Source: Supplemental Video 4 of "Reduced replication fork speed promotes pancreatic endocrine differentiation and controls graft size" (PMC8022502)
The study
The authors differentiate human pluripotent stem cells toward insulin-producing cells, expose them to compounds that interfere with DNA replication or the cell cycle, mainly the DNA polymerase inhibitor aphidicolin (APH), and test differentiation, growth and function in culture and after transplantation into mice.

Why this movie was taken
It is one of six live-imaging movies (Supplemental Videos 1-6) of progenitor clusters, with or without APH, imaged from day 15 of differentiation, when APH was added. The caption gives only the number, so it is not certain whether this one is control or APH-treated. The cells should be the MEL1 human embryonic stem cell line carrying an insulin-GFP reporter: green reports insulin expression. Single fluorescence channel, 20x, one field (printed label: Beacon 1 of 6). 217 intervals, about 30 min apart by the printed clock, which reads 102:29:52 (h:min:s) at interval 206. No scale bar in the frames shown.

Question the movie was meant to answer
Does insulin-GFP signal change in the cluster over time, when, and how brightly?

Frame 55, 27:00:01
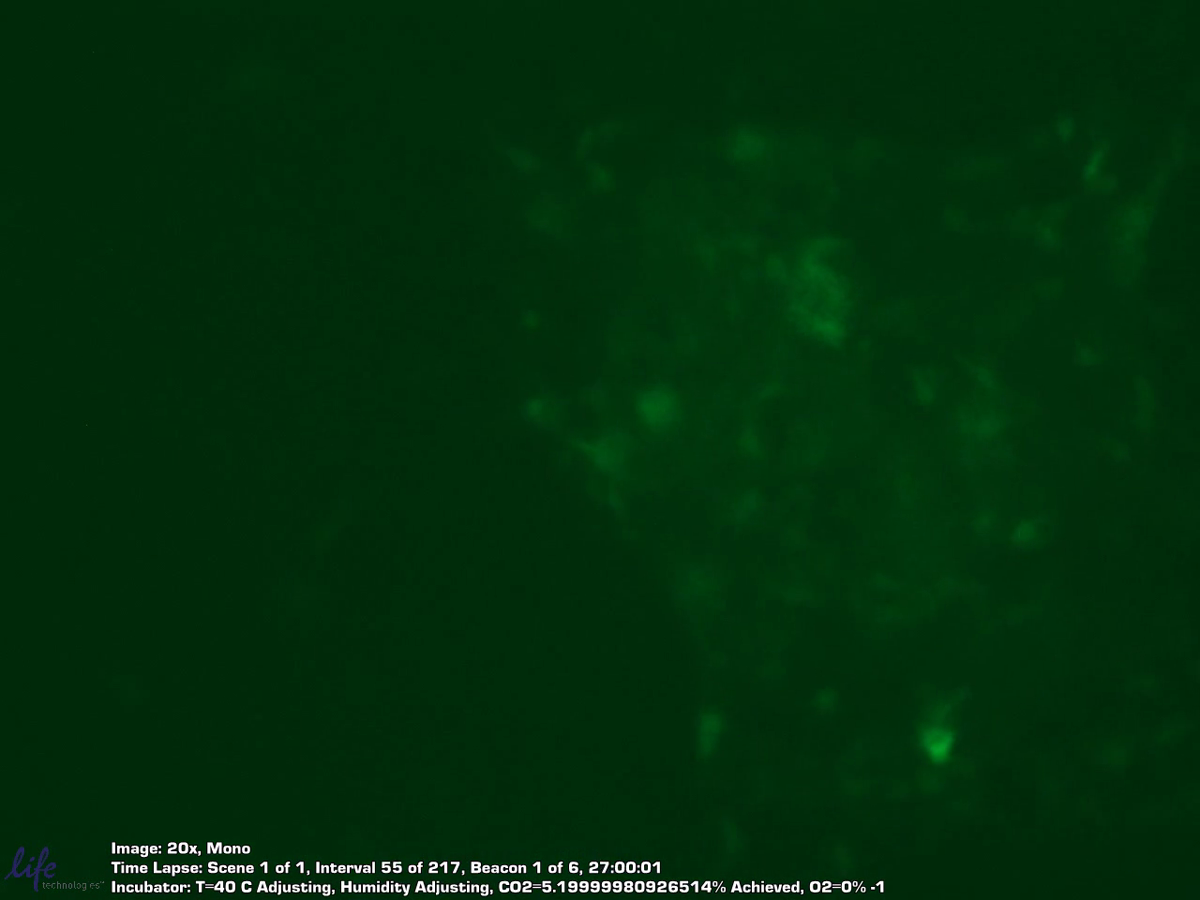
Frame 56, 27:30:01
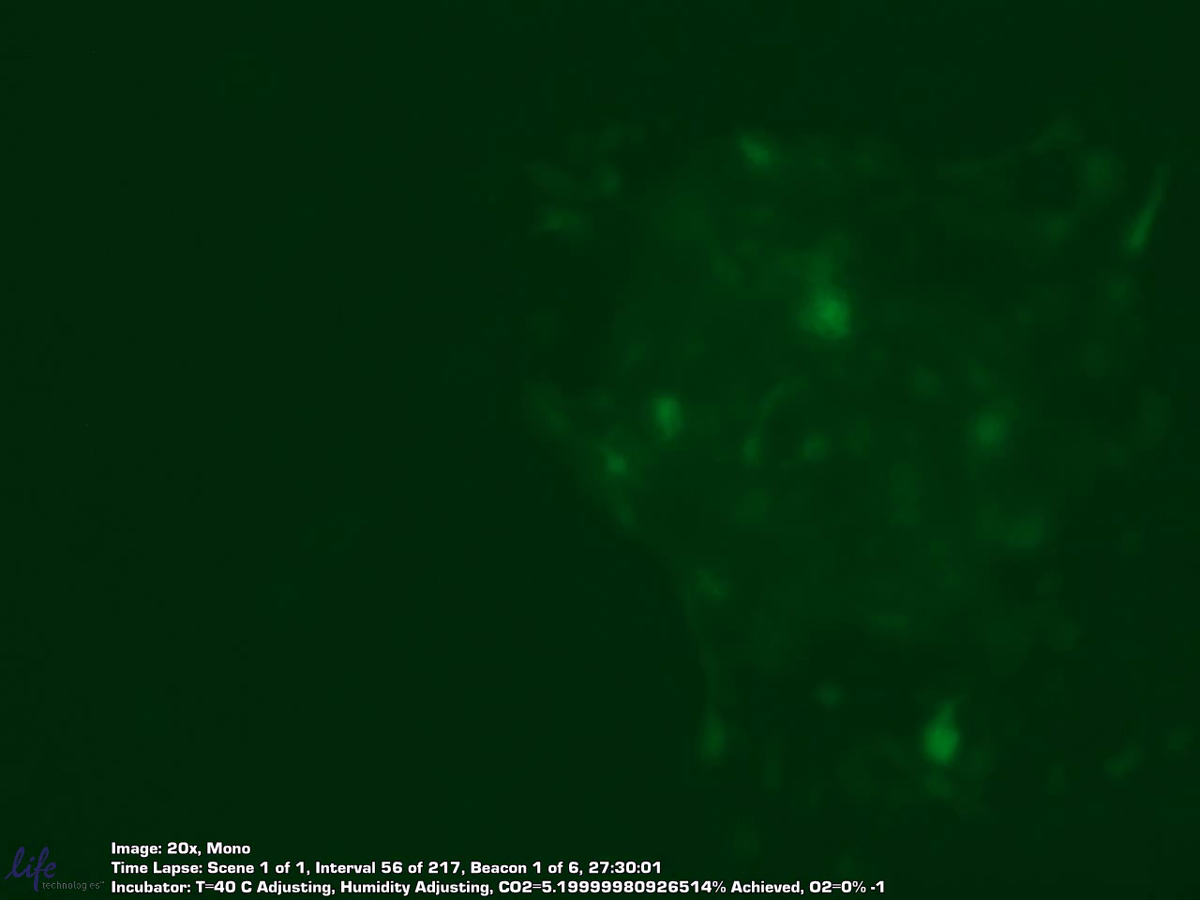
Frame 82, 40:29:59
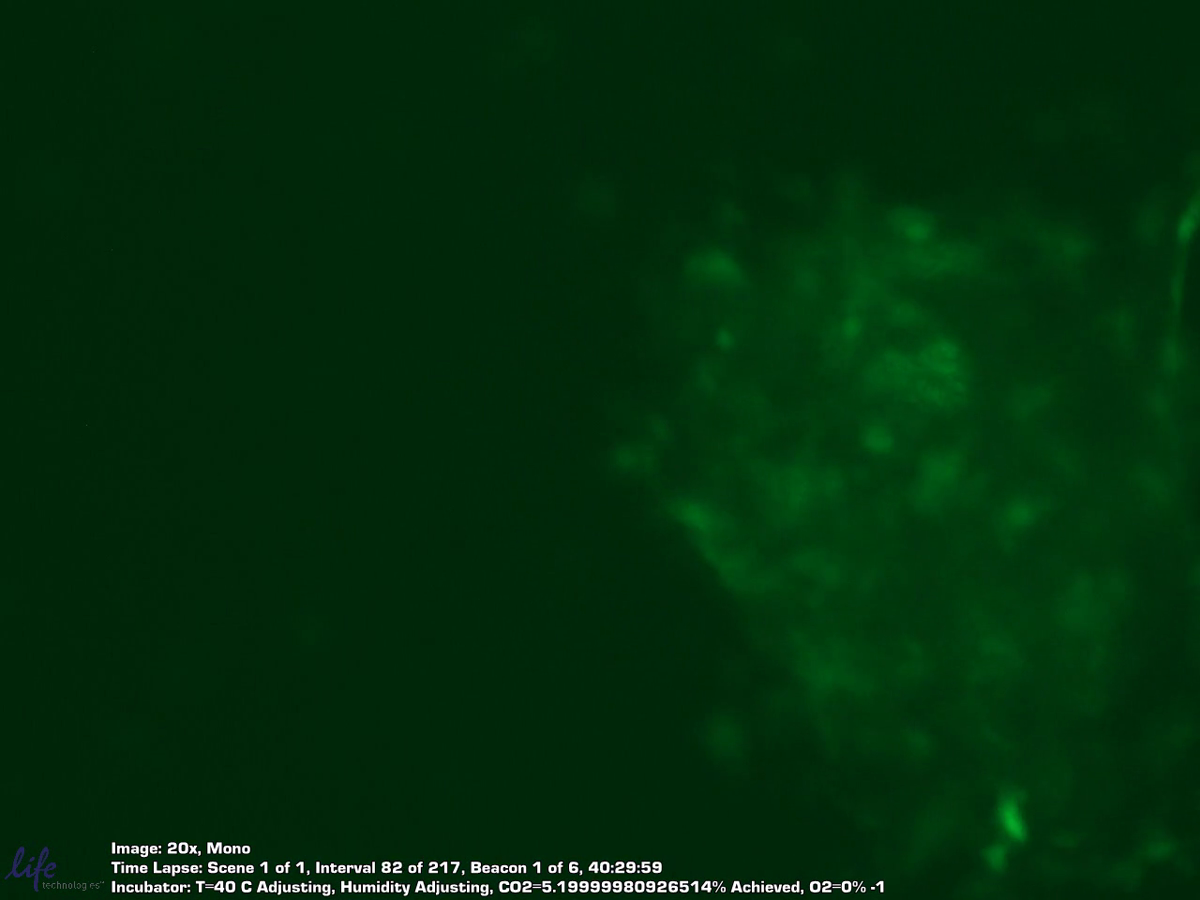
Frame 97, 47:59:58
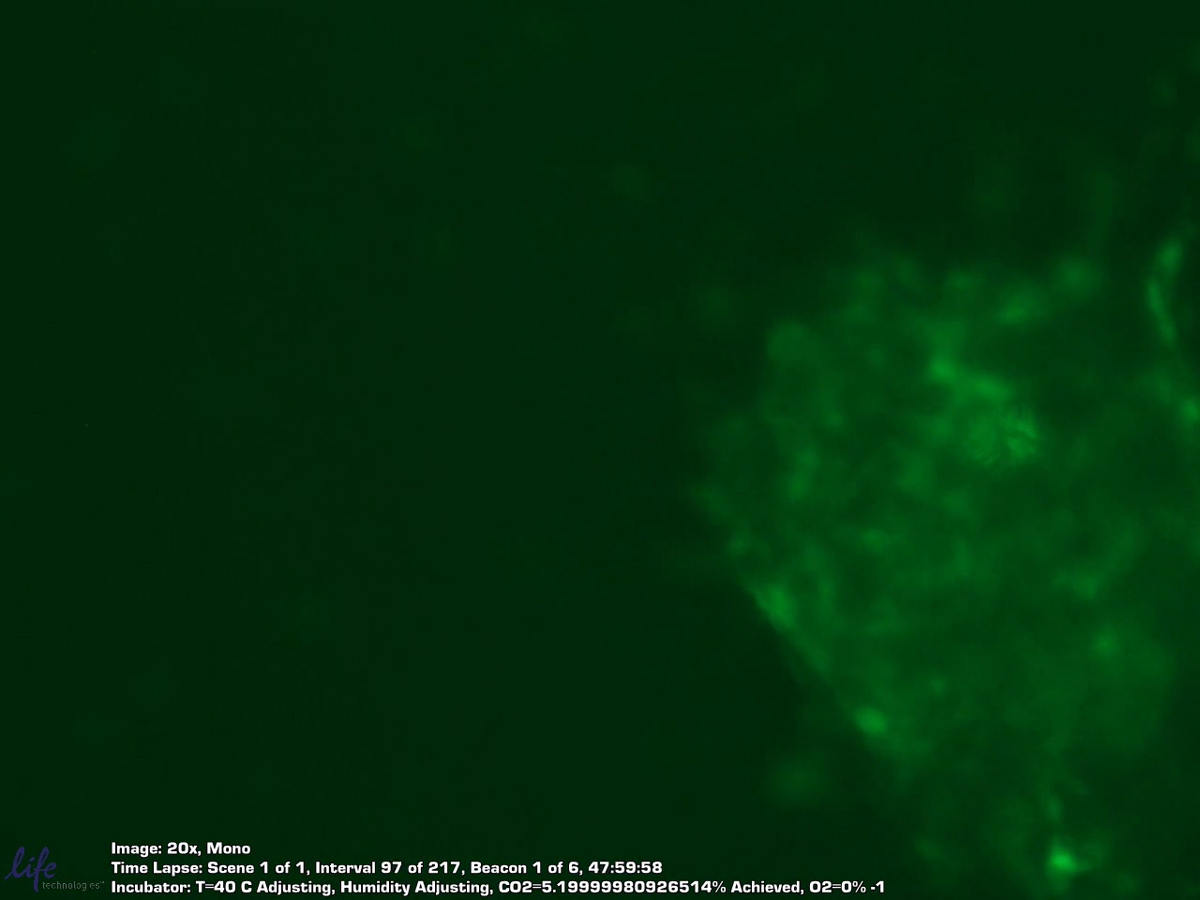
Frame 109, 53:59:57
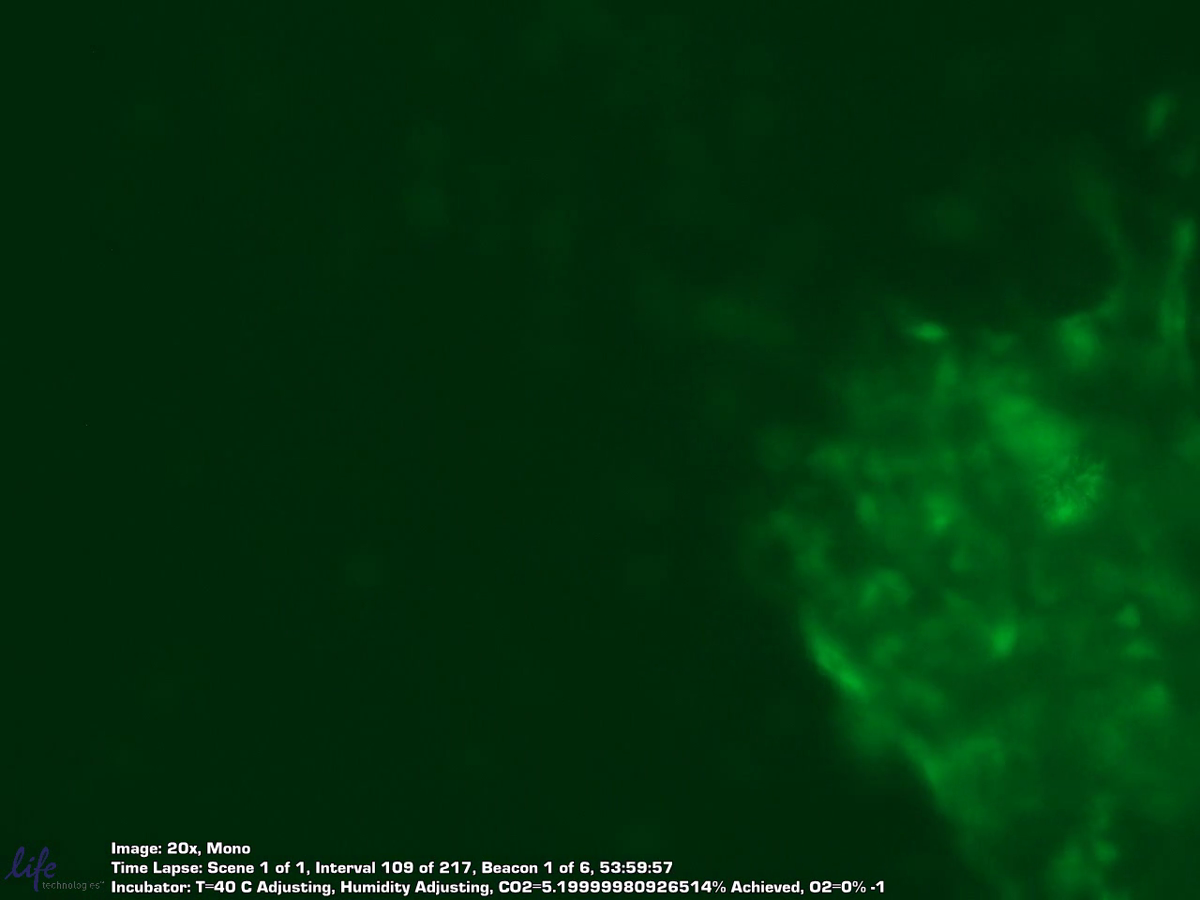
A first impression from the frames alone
The first bright insulin-positive cell may turn into a body about two cells wide, with radiating streaks, that keeps reorganising for over a day. Seen: the brightest starting cell becomes a broad mottled patch from about 20.5 h. At the place it drifts to, fine streaks narrower than a cell appear by about 43-46 h, condense by 58-61 h into a round body with a radial, chrysanthemum-like texture, loosen into an incomplete ring at 62 h, and grow finer and fainter by 70 h. No other region shows this texture. Inference: candidates are (a) a swollen GFP-filled cell crowded with GFP-excluding vacuoles, so that the streaks are cytosol between dark vacuoles, (b) a rosette of thin processes around a small lumen, (c) a phagocyte-like cell or debris with autofluorescent vesicles, (d) a radiating crystalline precipitate. Rearrangement over hours argues against an inert crystal, and coherence for more than 20 h is long for a simple apoptotic body. Continuity with the original cell is likely from position but unproven, because positive neighbours overlap it from about 35 h.

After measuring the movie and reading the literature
A mottled, restless insulin-positive body in two clusters
In 1 of 6 filmed clusters the brightest insulin-reporter cell at the start widens into a finely mottled patch, and a mottled body lies at its likely later position; a second cluster (2 of 6 in all) has a similar body, but it is not clearly radial and blurred single-plane images cannot say what it is.

A mottled insulin-GFP body is present in 2 of 6 filmed clusters; what it is could not be tested. The decisive tests (z-stack, membrane dye, death marker, second channel, raw frames) do not exist for these movies, and two tests that could be run came out against the first reading. The streaks are not radial (0.48 against 0.46 at control spots), and the fine pattern does not turn over in a special way: correlation falls from 0.40 to 0.26 between 30 min and 2 h, while a control spot falls from 0.53 to 0.29.

What is seen in Video 4: the brightest starting cell is isolated for about 20 h and can be followed. It becomes usually 1.3-1.6 times wider, twice as wide only at frame 43, while its flux roughly holds to frame 40 and then falls about 40% below its peak by frame 55. By eye it is finely mottled from about frame 42 to 55, and a mottled body lies at its likely position from about frame 86 to 129, with an incomplete ring at 122-125. Fine-scale energy exceeds the 99th percentile of comparably bright areas only at frames 91-121; at the other sampled frames it does not. No 16-pixel block pattern was found. Continuity between the early patch and the late body is plausible but unproven, with tissue flow about 60 pixels off by frame 108.

Focus or illumination matters: at frame 56 background and sharpness step down, and the texture is lost for a time.

Video 5 has a similar body at frames 46-80, grown from a faint haze and not from the brightest cell. So origin from the first bright cell is 1 of 2 bodies. None was found in Videos 1, 2, 3 and 6, by a search limited to the top hotspot of every third frame.

The best explanation, at about 55%, is a spread or enlarged positive cell or small group near focus, its signal interrupted by non-fluorescent structure. Bright granules and dark vacuoles cannot be told apart: skew is mostly negative early and in Video 5, mostly positive late. Ordinary overlapping cells coming into focus are the main rival, about 25%.

The source text and Figure 2 use the videos for onset and brightness only. The nearest known results are dynamic endocrine protrusions in zebrafish (PMC5818004) and vacuolization by macropinocytosis (PMC4329815). What remains new is only a description. Interest is low to moderate.

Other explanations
(a) Focus and overlap only: ordinary overlapping positive cells entering focus as the cluster contracts, about 25%. For: the frame-56 step, haze turning sharp in Video 5, widening that defocus could mimic, unproven continuity. Against: the other sharp hotspots displayed look smooth. (b) Rosette of processes round a lumen, about 8%. For: dark centre at frames 103-104 and 122-125. Against: no radial excess; centre not stable. (c) Phagocyte-like cell or autofluorescent debris, about 8%. For: cultures later break into rounded bright bodies. Against: early continuity with a reporter-bright cell; not excludable with one channel. (d) Compression or sharpening artefact, about 3%: no 16-px block peak, localised, moves with tissue; raw frames unavailable. (e) Crystal, about 1%: pattern turns over within 1-2 h.

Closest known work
Nearest opened: PMC5818004, live zebrafish endocrine cells with fine dynamic protrusions during clustering. Same: changing fine structure in new endocrine cells as they cluster. Differs: confocal, membrane label, protrusions between cells, no long-lived mottled body. Also opened: PMC4329815, review of macropinosome vacuolization. Same: cells filling with changing, coalescing vacuoles. Differs: mostly cancer cells under Ras or drugs, ending in death; vacuoles are not demonstrated here. What is left as new is only the description of a mottled body in 2 of 6 human stem-cell clusters. Abstracts only: PMC5394774 (beta-cell apical domain), PMC11350089 (hES reporter lines).

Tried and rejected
Template tracking drifted onto a neighbouring bright band late in the movie; hand-set anchors replaced it, which weakens independence. Coarse sharpness did not single out the body; the finer band did only at frames 91-121. Skew and radial tests were uninformative or negative and were not validated on a known positive. Tissue-flow advection did not settle continuity. The turnover null and controls share a best-match search that inflates all correlations. Searches on aphidicolin-type enlargement or vacuoles and on time-lapse of first INS-GFP cells found no match.

